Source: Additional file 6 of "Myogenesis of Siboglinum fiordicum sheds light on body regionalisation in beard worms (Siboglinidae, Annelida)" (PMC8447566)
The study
The authors describe how muscles and body regions develop in larvae of the marine tube-dwelling worm Siboglinum fiordicum, using confocal and electron microscopy of fixed larvae at successive stages. They also film live larvae to relate anatomy to movement.

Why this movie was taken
It is part of the set of live recordings of larval behaviour, here at the competent stage, the oldest larval stage studied (up to about 900-1000 µm long). Competent larvae were raised in the laboratory for 1-2 weeks from metatrochophores taken out of female tubes collected in Norway. The animal is untreated and unstained, in natural colour, lying on sediment particles. It has chaetae (bristles), including a set on the first segment of the opisthosoma, the posterior body region. Single panel, filmed with an iPhone 6S on a stereomicroscope; a text label is printed at lower right. No clock or scale bar is visible in the frames supplied; frame interval and playback speed are not stated.

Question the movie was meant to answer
How does a competent larva move on sediment, and what part, if any, do its chaetae play?

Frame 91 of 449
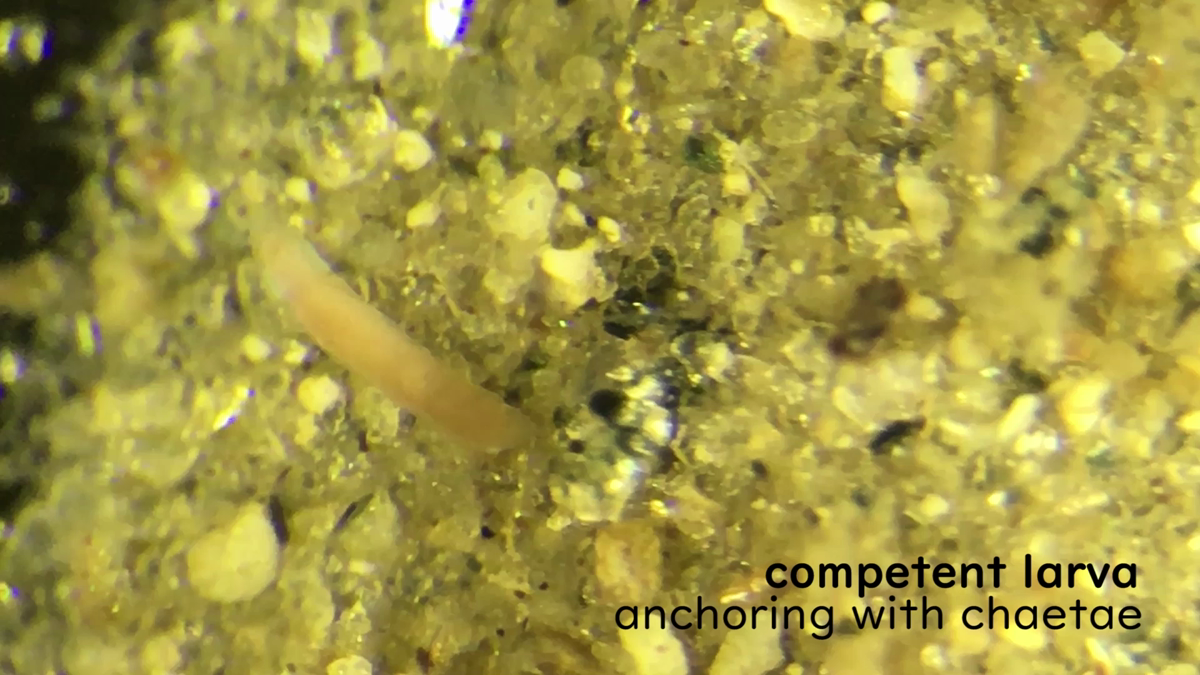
The system is a competent larva of a beard worm, a small annelid close to settling, whose body is organised into a front region, a long trunk and a short segmented opisthosoma at the rear. In annelids generally, longitudinal muscles shorten and bend the body, while circular muscles, where well developed, narrow and lengthen it. Larvae of this species also carry ciliary bands that could drive swimming or gliding (PMC9613708). Muscle shortening moves a worm forward only if one part grips the ground while another slides, and chaetae can supply that grip. Those on the first opisthosomal segment are well placed to hold the rear, but the trunk also bears ring-like rows of chaetae (PMC9613708). The movie asks whether this larva uses its chaetae that way on sediment.

Here the larva lies among the grains as a smooth, gently curved cylinder, extended, with no local bulge or constriction to mark a strong contraction. The trunk is dense and opaque, probably from yolk, which still packs the gut cells of competent larvae of this species (PMC9613708). One end is paler and more translucent, and could be the yolk-poor front region, but a single frame cannot settle head from tail. The opposite end meets the grains closely. The chaetae are not resolved, so the printed "anchoring" is the authors' interpretation, to be tested by whether one end stays fixed as the rest moves.

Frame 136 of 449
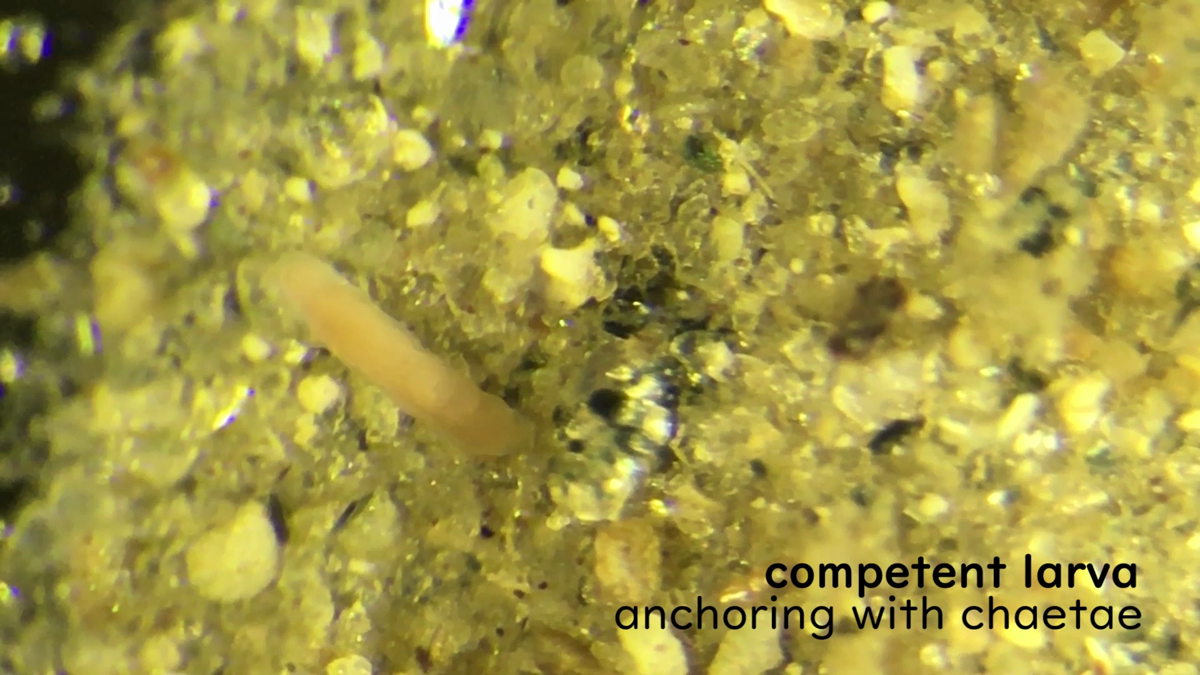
The larva begins to contract toward one end that stays put, the pattern expected if muscle pulls a free part of the body toward an anchored part. The paler end first creeps slightly outward, then from about frame 121 swings aside and draws back with increasing speed, while the opposite end keeps its place among the same grains. By the current frame the body has lost about a seventh of its visible length, its curve has flattened and it is slightly thicker, most clearly toward the pale end. Longitudinal muscles contracting against nearly constant internal volume would explain this, with unequal shortening on the two sides adding the change of curve. Tilting of the pale end out of focus could exaggerate the shortening.

The stationary end supports anchoring, and would fit the chaeta-bearing opisthosoma, but the chaetae remain unresolved; adhesion or wedging between grains could also hold it. The larva has made no net advance: its free end moved back toward the fixed one.

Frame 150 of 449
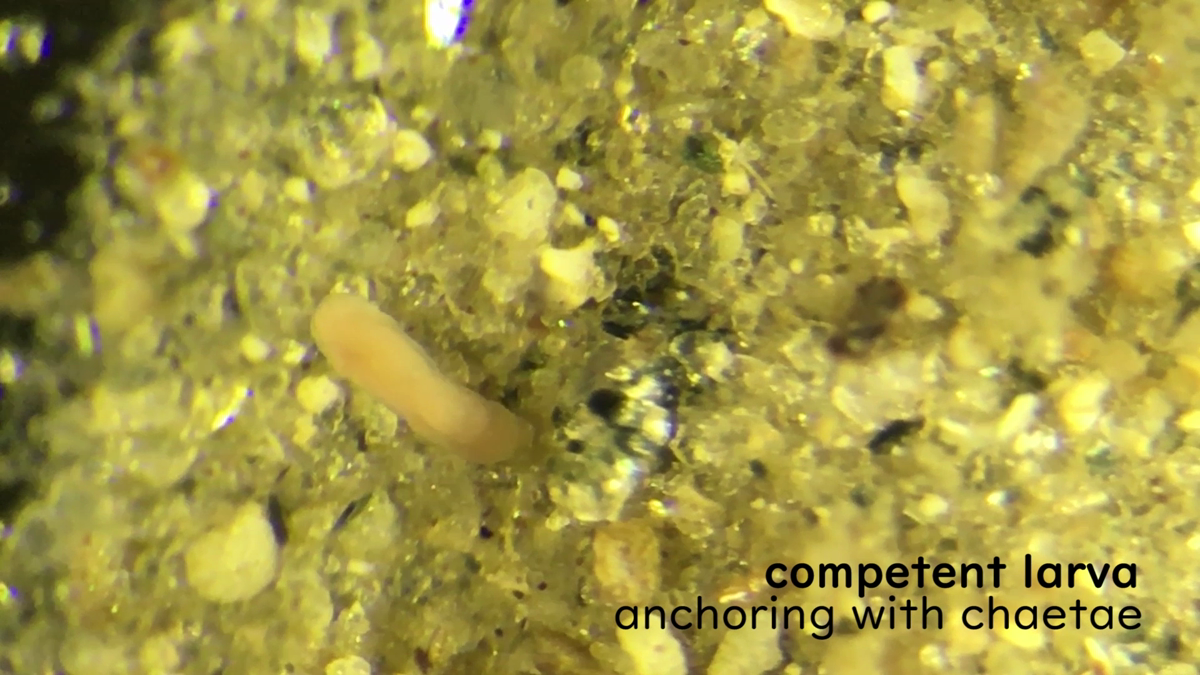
The larva keeps contracting along its length, drawing its free end toward the end held among the grains. Longitudinal muscles are probably shortening on both sides of the body, more strongly on one, since the body also curves again. It loses roughly a fifth of its visible length in a steady, graded retraction, while the part nearest the free end thickens most, by about a seventh, and the part beside the held end does not thicken. Thickening as length falls is what a body of nearly constant volume should do, so this strengthens the case for real contraction over tilting alone. Its concentration toward the free end suggests that the outer part of the body is the most extensible.

The free tip also turns rounder, more opaque and better defined. Its earlier pallor may therefore have come partly from being stretched thin or out of focus, which weakens the idea that it marks a fixed yolk-poor region.

The opposite end barely shifts against its neighbouring grains despite the pull, so its grip holds. That fits chaetal anchoring, but with no chaetae visible, adhesion or wedging remains possible. The larva has still gained no ground.

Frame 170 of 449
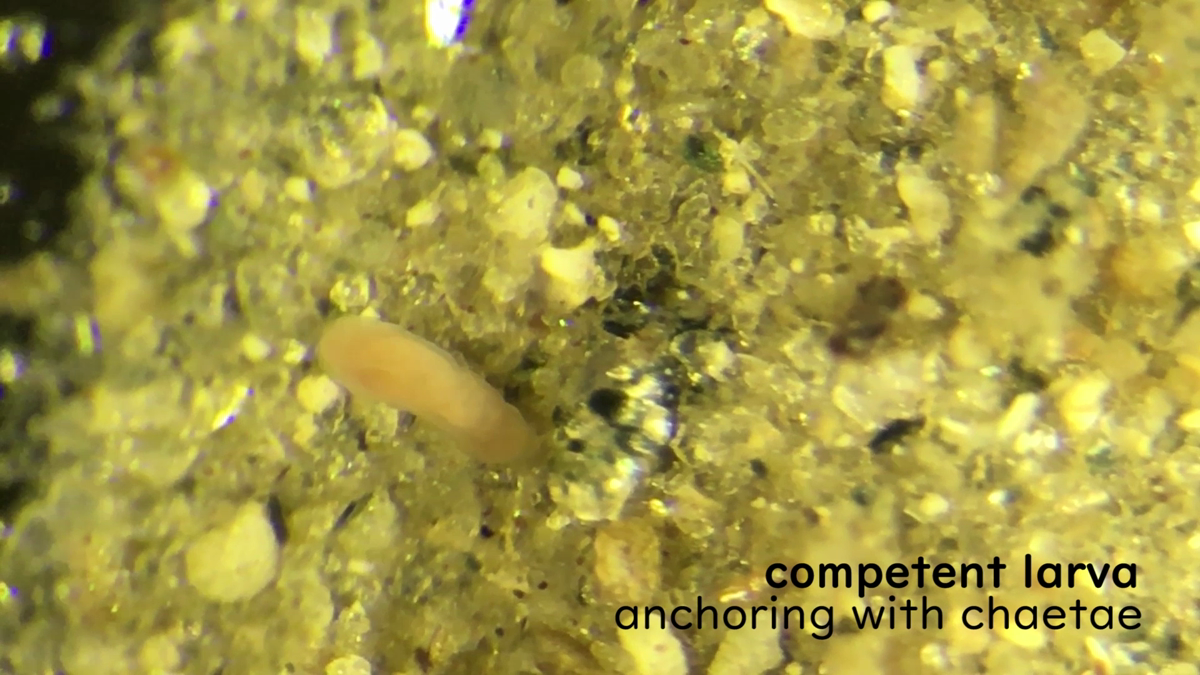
The larva switches from shortening to bending: its length falls only a little more, while its curve straightens and then reverses. The likely cause is a change in which side pulls. Longitudinal muscle along the formerly concave flank probably relaxes as muscle along the opposite flank shortens, so the free end swings sideways toward the neighbouring rounded pale grain. The shift is smooth, with the body nearly straight midway and the opposite curve clearest at the end. An already curved larva rolling about its long axis could look similar, and without surface landmarks that cannot be excluded.

The held end stays among the same grains but changes its angle slightly, so the hold seems to act as a flexible pivot rather than a rigid clamp. Chaetae at the rear could hold in this way, but they remain unresolved. Such sweeping could reposition or probe with the free end, though this is a guess; the larva still makes no clear advance.

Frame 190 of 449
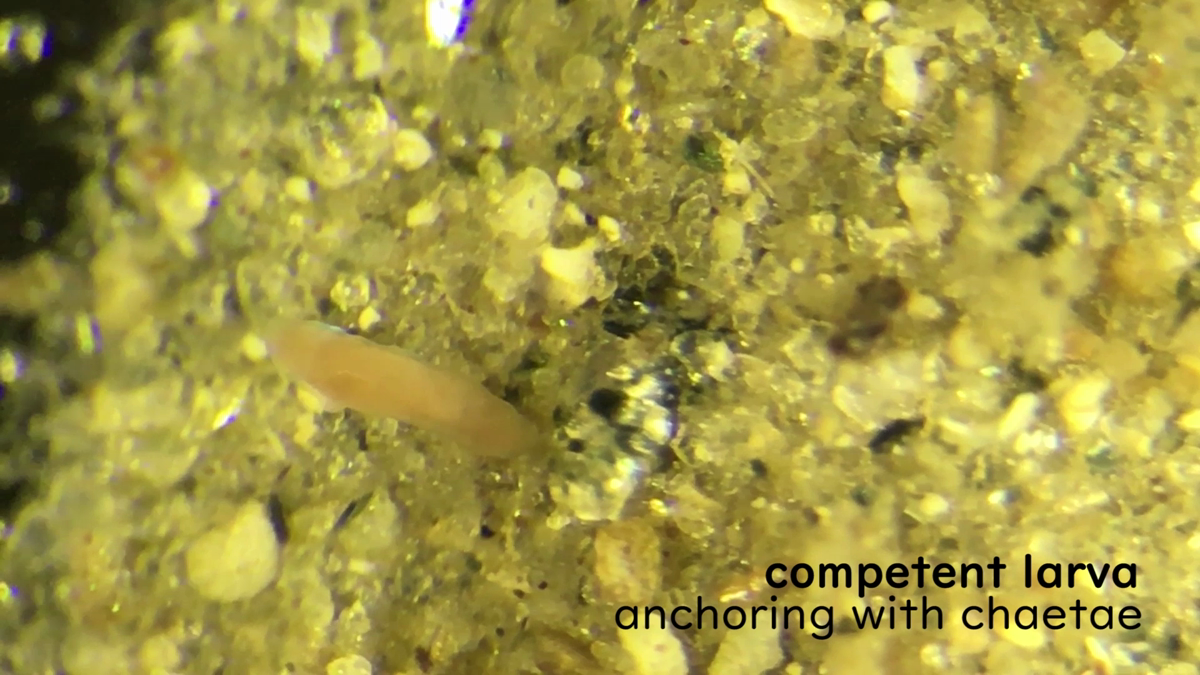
The larva now re-extends, pushing its free end away from the held end and completing a contract-and-stretch cycle about one grip. The body lengthens by roughly a sixth, slowly at first and then faster, while its curve nearly straightens. The slimming is uneven: the part nearest the free end narrows by about a tenth and tapers, while the middle and rear of the trunk hardly change. Longitudinal muscles are probably relaxing while circular muscles squeeze the outer part of the body, whose nearly incompressible contents turn that narrowing into length. The study's companion recordings of competent larvae place peristaltic circular muscle in the forepart, which fits if this is the front end. Elastic recoil of the body wall could contribute. Localised narrowing during lengthening is hard to explain by rolling alone.

The free end turns pale again as it stretches over the neighbouring grains, which supports the earlier idea that its pallor comes partly from thinning, with some defocus.

The held end barely shifts, so the grip that resisted pulling now also serves as a backstop for pushing. Rear chaetae would suit this, but remain unresolved. The free end has recovered lost reach; the larva as a whole has not advanced, because its held end has not followed.

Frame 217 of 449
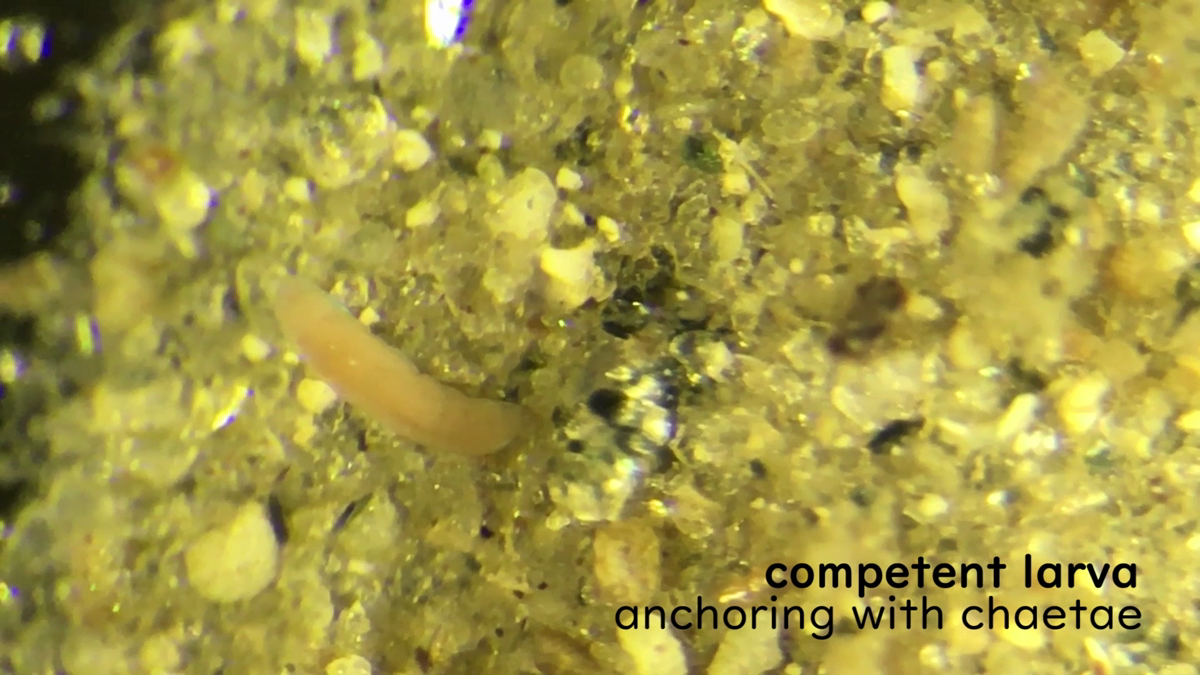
The larva now bends without much change in length, sweeping its free end away from the rounded pale grain it had swung toward earlier. Longitudinal muscle along the flank facing away from that grain is probably shortening while the opposite flank yields. The body stays almost straight at first, then curves more quickly in the second half of the interval, most sharply in the part nearer the held end. The concave flank develops small notches, as expected if the body wall is buckling where its muscle shortens. This supports active bending, although bright specks newly visible on the trunk could mean some rolling too.

The held end turns with the bend but keeps its place beside the same dark grains, reinforcing the flexible-pivot reading. It has now resisted pulling, pushing and sideways swings in both directions. Chaetae could provide such a hold, but remain unresolved, so adhesion or wedging is not excluded. The sweep redirects the free end; the larva still makes no net advance.

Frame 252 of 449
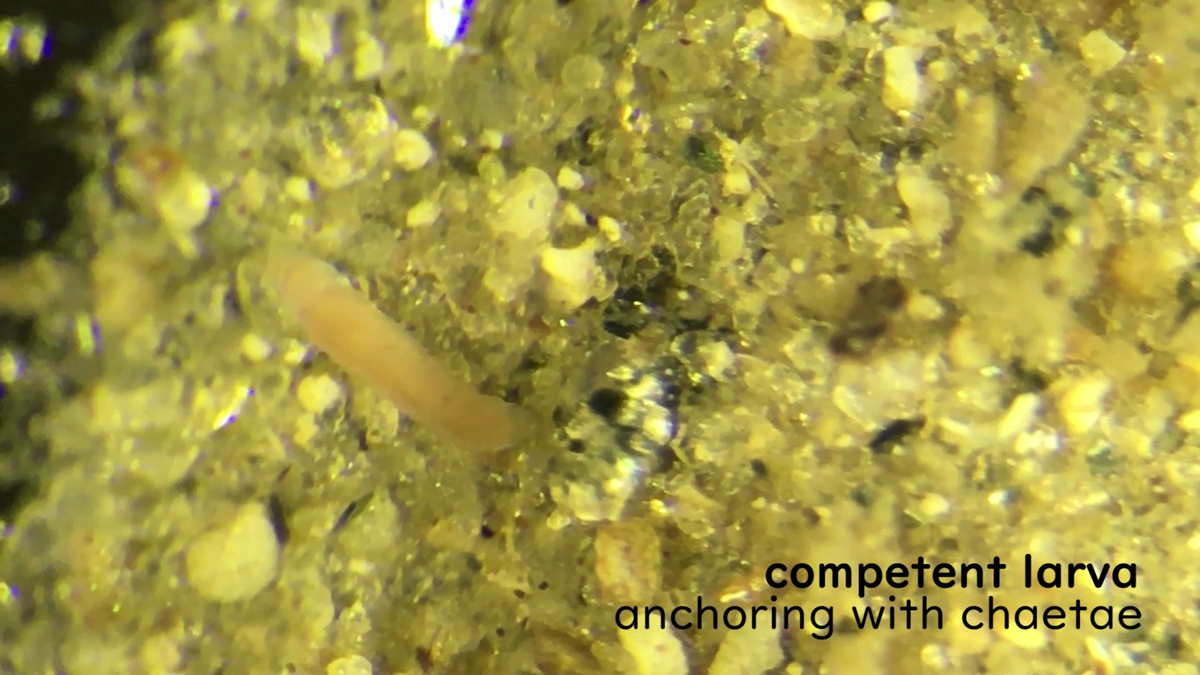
The larva relaxes its sideways bend and lengthens again, pushing the free end outward from its hold. Longitudinal muscle along the concave flank is probably yielding, with elastic recoil or circular muscle squeezing adding the modest extension. Most of the trunk straightens gradually and slims slightly, and its mid-flank notch smooths out, as expected if that notch was a wall buckle. The remaining curve is concentrated in a short piece beside the held end, so the body now hinges close to its grip. That short piece could be the opisthosoma, but no segment boundary is resolved.

The free end now shows a pale cap with a fairly clear border against the opaque trunk, so a distinct yolk-poor end region is likely again, though stretching and defocus still contribute. The cap does not by itself identify the head: the held end also has a narrow translucent rim, and in the study's companion recording of a larva burrowing head down, the free rear end is translucent too. This is the front only if the held end is the rear, as the printed label implies.

The held end keeps its place through a second extension, so the grip persists, chaetal or otherwise. The larva regains reach without advancing.

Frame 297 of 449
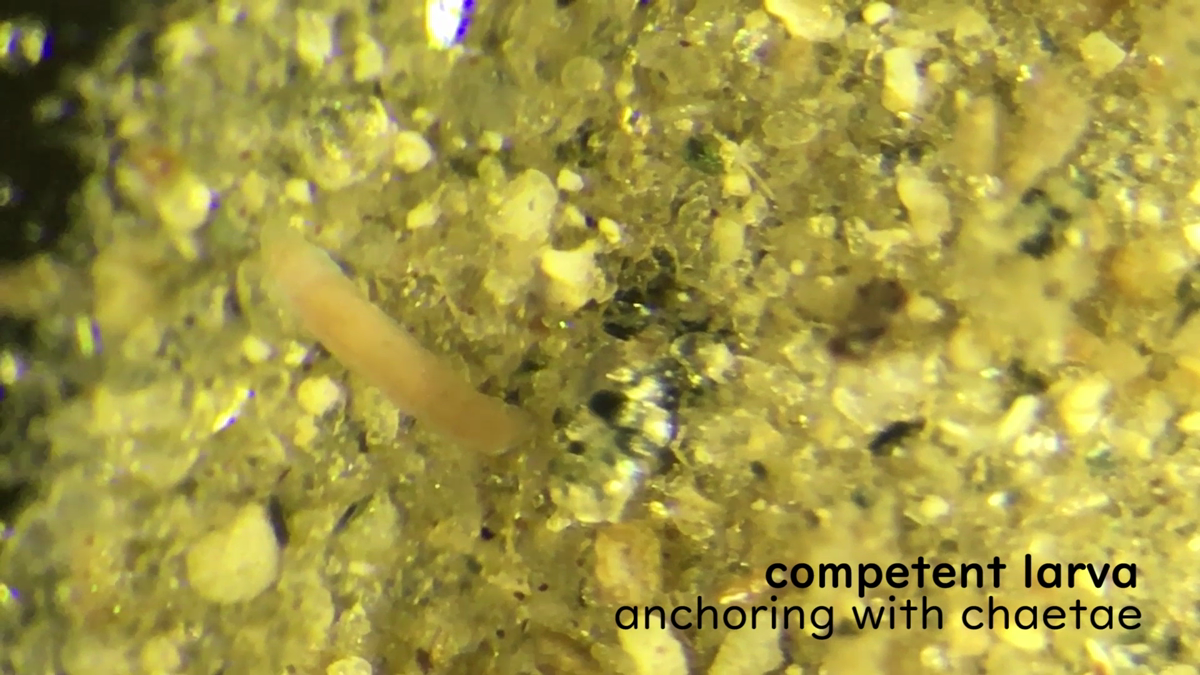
The larva goes on extending slowly instead of settling: it gains about another sixteenth of its length, as much as in the interval before. The pale end leads, advancing by about a third of a body width and turning slightly aside, and displacement grows along the outer part of the body toward the tip. The middle of the trunk slims a little while the rear of it keeps its width. This suggests that the outer part can lengthen partly independently, probably through gentle circular-muscle tone with longitudinal muscle relaxing, or through elastic recoil. The tip's soft focus leaves some tilting possible.

Near the held end, the bend opens slightly and its notch softens, consistent with longitudinal muscle along that concave flank relaxing further. The end itself stays beside the same grains, so its hold outlasts the vigorous pulling and bending. Quiet holding like this would suit passive anchoring by chaetae, but they remain unresolved, and adhesion or wedging would look the same. The larva again makes no net advance.

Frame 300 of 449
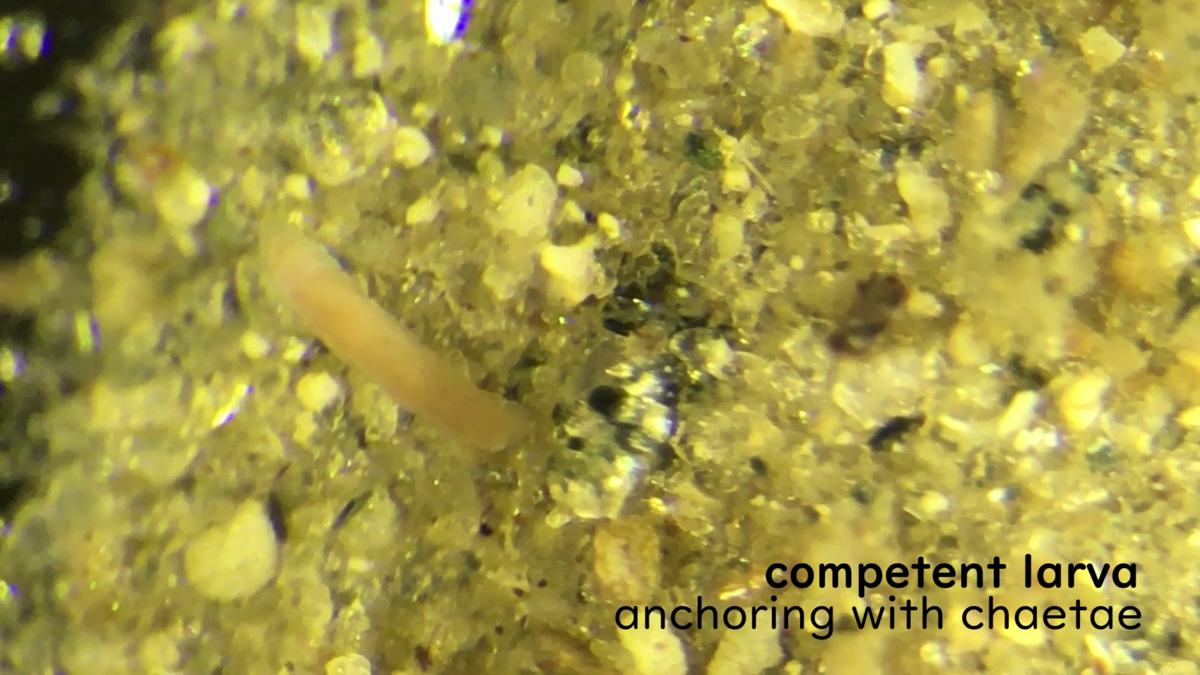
The larva holds its extended, gently curved posture, with no contraction, bend or advance that can be separated from a tiny shift shared by the larva and the grains around it. The trunk keeps its length and width, the pale tip keeps its taper, and the held end stays beside the same grains. Three frame steps is a very short time compared with the earlier contraction and extension, so this stillness shows only that no fast twitch or release occurred. It cannot show whether the muscles are relaxed or holding steady tension.

The hold at the rear-most candidate end persists without visible effort. That remains compatible with passive anchoring by chaetae, but with no pull acting on it here, the interval does not test the grip or separate chaetae from adhesion or wedging.

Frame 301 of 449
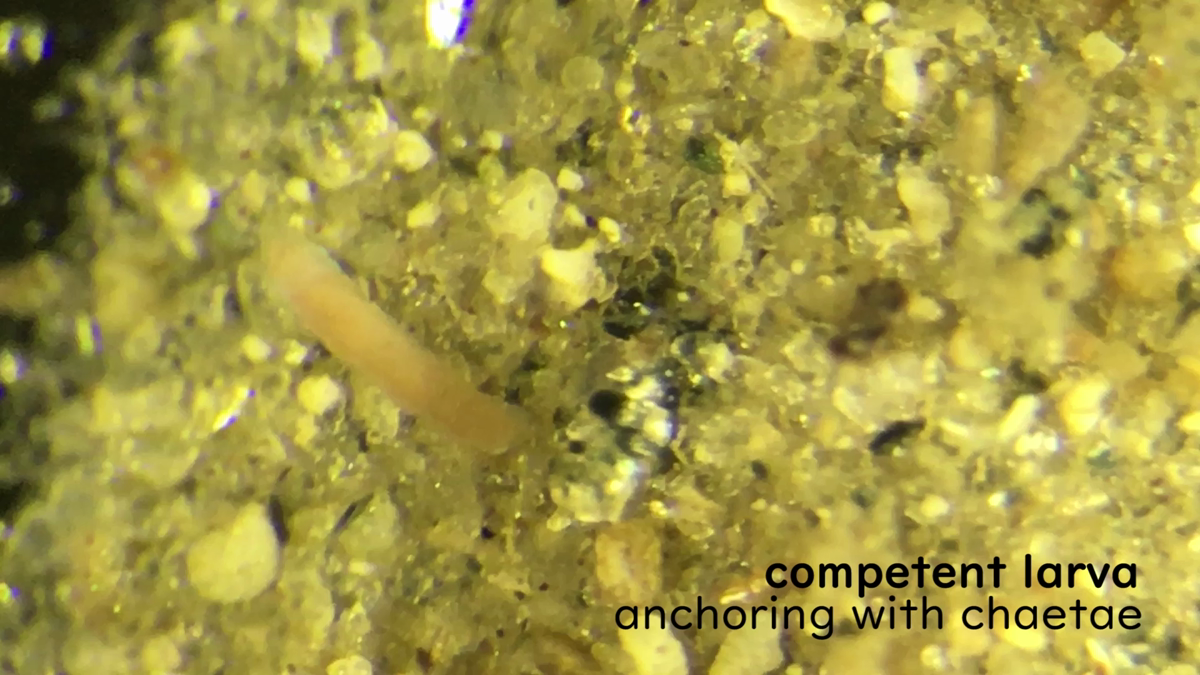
The larva does not visibly change over this single frame step: it keeps its extended, gently curved posture, with the same trunk width, tapered pale tip and bend near the held end. Larva and surrounding grains shift together by a tiny amount, so this is movement of the view or dish rather than crawling, and the held end keeps its place relative to its neighbouring grains.

One frame is too short to show a slow muscle contraction or ciliary gliding, so the stillness rules out only an abrupt twitch or a sudden loss of grip. The muscles could be relaxed or holding steady tone. With no visible pull on the held end and no chaetae resolved, the interval adds nothing to the choice between chaetal anchoring, adhesion and wedging.

